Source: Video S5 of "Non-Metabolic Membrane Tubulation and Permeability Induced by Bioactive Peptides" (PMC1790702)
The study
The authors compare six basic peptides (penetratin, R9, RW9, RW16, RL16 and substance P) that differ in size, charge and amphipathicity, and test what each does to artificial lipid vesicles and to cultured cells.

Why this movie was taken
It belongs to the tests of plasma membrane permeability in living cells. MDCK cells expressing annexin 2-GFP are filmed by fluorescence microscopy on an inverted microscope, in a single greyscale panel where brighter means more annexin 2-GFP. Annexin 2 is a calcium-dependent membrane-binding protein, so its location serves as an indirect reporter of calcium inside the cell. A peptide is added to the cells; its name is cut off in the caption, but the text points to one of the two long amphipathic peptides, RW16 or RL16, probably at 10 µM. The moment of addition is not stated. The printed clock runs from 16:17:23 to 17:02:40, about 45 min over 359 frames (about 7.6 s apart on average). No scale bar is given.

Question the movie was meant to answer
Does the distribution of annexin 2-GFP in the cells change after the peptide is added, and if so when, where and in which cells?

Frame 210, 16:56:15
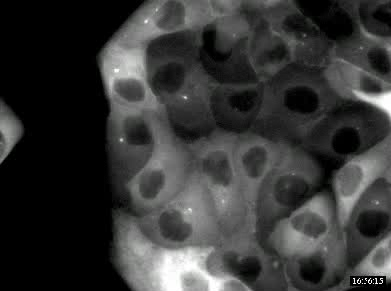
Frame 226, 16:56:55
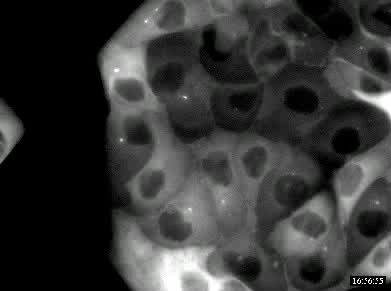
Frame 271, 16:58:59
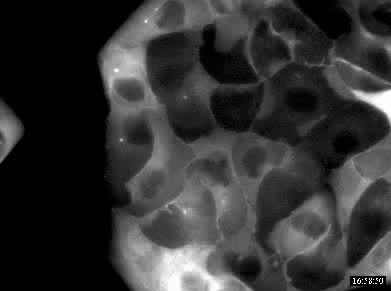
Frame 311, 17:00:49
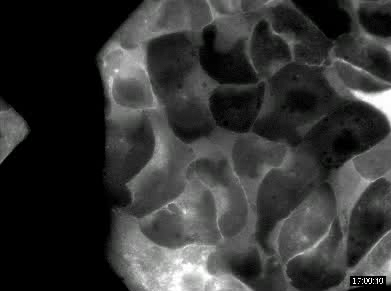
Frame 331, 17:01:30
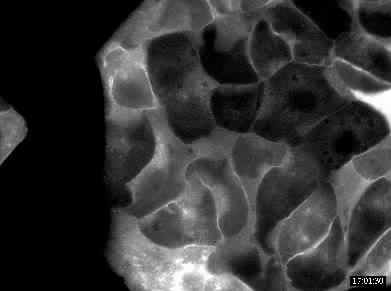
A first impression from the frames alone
Response order runs roughly from dim, interior cells to bright, free-edge cells. Frames: the earliest clear losses of cytoplasmic annexin 2-GFP are in the small dim central cell, the two large dim cells and cells around the gap (about frames 236-256). The bright cell at the foot of the gap changes between about frames 277 and 297, and the bright free-edge cell with the ringed nucleus is among the last (about 297-318). Free-edge cells expose more lateral membrane to the medium, so simple peptide access would predict the opposite order. Inference: abundant annexin 2 may aid membrane repair or bind calcium and delay failure, or interior cells may differ in membrane or junction state. A detection bias is possible, because a given transfer is easier to see in a dim cell. The order is imperfect: a fairly bright gap-side cell responds early. Expression and position are confounded in one field.

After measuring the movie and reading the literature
Dim cells tend to respond before bright neighbours
In one film of kidney epithelial cells made leaky by a peptide, cells carrying a dim annexin 2 reporter tended to move it to the membrane earlier than brighter neighbours, within a spread of about two and a half minutes, but the cause of the delay was not tested.

What is missing comes first: no calcium dye, no cell height, no annexin dose series and no second field exist for this film, so the cause of the order is untested.

Cells in this island respond one after another. Measured by loss of the nuclear shadow, each on its own scale, half-times of 22 cells span frames 241 to 297, about 150 s. The field is that of Figure 7E,F, so the peptide is RW16. The printed '4' looks like a '1'; the film is a continuous 15 minutes.

The first reader proposed two orders: dim before bright, interior before edge. The first holds in part. Eight of 11 dimmer cells fell in the earlier half and 8 of 11 brighter ones in the later half; among 24 neighbouring pairs the dimmer cell went first in 23. Half-time rises with brightness (rho 0.70; 0.68 by an independent measure), also among interior cells and after adjusting for position. A simulation with a common onset does not produce it, so it is not only that change is easier to see in dim cells. Yet it is not a smooth grading: within the brighter 11 cells there is no clear relation (rho 0.34, p=0.31), and the middle and bright thirds do not differ. Mostly, the dimmest third goes early.

The second order is weak. It rests on a few left-edge cells and loses significance when the two latest are dropped. In the RL16 panels, free-edge cells at the tip had responded by ten minutes (by eye).

Why might dim cells go first? Annexin 2 aids repair, and its knockdown sensitises HeLa cells to a fungal peptide toxin and two bacterial toxins. More annexin could delay failure, or more reporter could need more calcium to shift the same fraction; but simple buffering predicts slower transitions in bright cells, and none was seen (width rho 0.07). Thin cells are an equal rival: they look dim in widefield and load faster. Nuclear area and spacing did not explain the trend, but they are crude stand-ins for height.

The paper scores the response yes or no, with no per-cell timing. The nearest work I opened plots annexin A2-GFP half-times cell by cell without, in the passages read, relating them to expression. Other movies show vesicles.

Verdict: dim-before-bright is real in this field, interior-before-edge doubtful, cause open. A calcium dye with graded annexin 2-GFP against GFP alone, plus cell height, would decide.

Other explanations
Probabilities are for the main cause and sum to one with the 0.30 above.
1) Cell height or shape, 0.30. Widefield brightness is concentration times thickness; a thin, spread cell loads faster for its volume (established optics and geometry). For: fits 'dimmest third early' without any role for annexin. Against: nuclear area does not predict half-time (rho -0.05, n=19); brightness relation survives adjustment for it (0.69) and for nuclear spacing (0.69). Both are crude proxies; height untested.
2) Other cell state that covaries with expression (junctions, cycle, lipids, dye-independent leakiness), 0.20. Untestable in one channel.
3) Peptide arrival from one side or access at the edge, 0.05. For: x trend (-0.49), and neighbours resemble each other in the projection measure (p=0.02). Against: not by the contrast measure (p=0.57), brightness relation survives x,y adjustment, 23 of 24 neighbouring pairs go dimmer first.
4) Detection, glare or display effects, 0.05. Against: per-cell normalisation, common-onset simulation. The gamma test had no offset or clipping and is weak.
5) Chance or dependence among cells in one field, 0.10. Bootstrap lower limit 0.28-0.36.

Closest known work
Nearest: PMC12847973 (opened in passages). Same: annexin A2-GFP, half-time of cytosolic depletion cell by cell under membrane-damaging toxins, and knockdown sensitises cells. Differs: half-times not related to reporter amount in the passages read; HeLa, other toxins.
PMC9029135 (opened in passages): cell lines with more annexin A2/A5/A6 reseal AFM punctures faster. Differs: between lines, mechanical hole.
PMC6024578 (opened in passages): review; annexins differ in calcium threshold. Differs: between annexins, not between cells.
PMC7565960 (search abstract only): AnxA2 loss impairs muscle membrane repair.
PMC7606991 (search abstract only): calcium indicators are calcium buffers, the idea behind (b).
Left as new: only the per-cell relation between reporter brightness and delay, in one field.

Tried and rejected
Fixed square regions failed in several cells (lamella movement, clipped nuclei) and were replaced by segmented nuclei with rings. Ring-only sigmoid fits fail where the ring barely changes (12ring, 21). Segmentation leaks in 11gap, 17gapR, 26; amplitudes are small in 9mid, 16, 21. Excluding 9mid, 16, 21, 14foot, 17gapR, 26 raised rho to 0.78 and 0.84, but 11gap stayed in, so this subset was my choice and is not the headline. Projection and contrast half-times disagree by 40-60 s in cells 11gap, 16, 18, 19. Times in checks used the misread clock; ranks are unchanged with the corrected clock. Time of peptide addition is unknown, so only relative delays are meant.

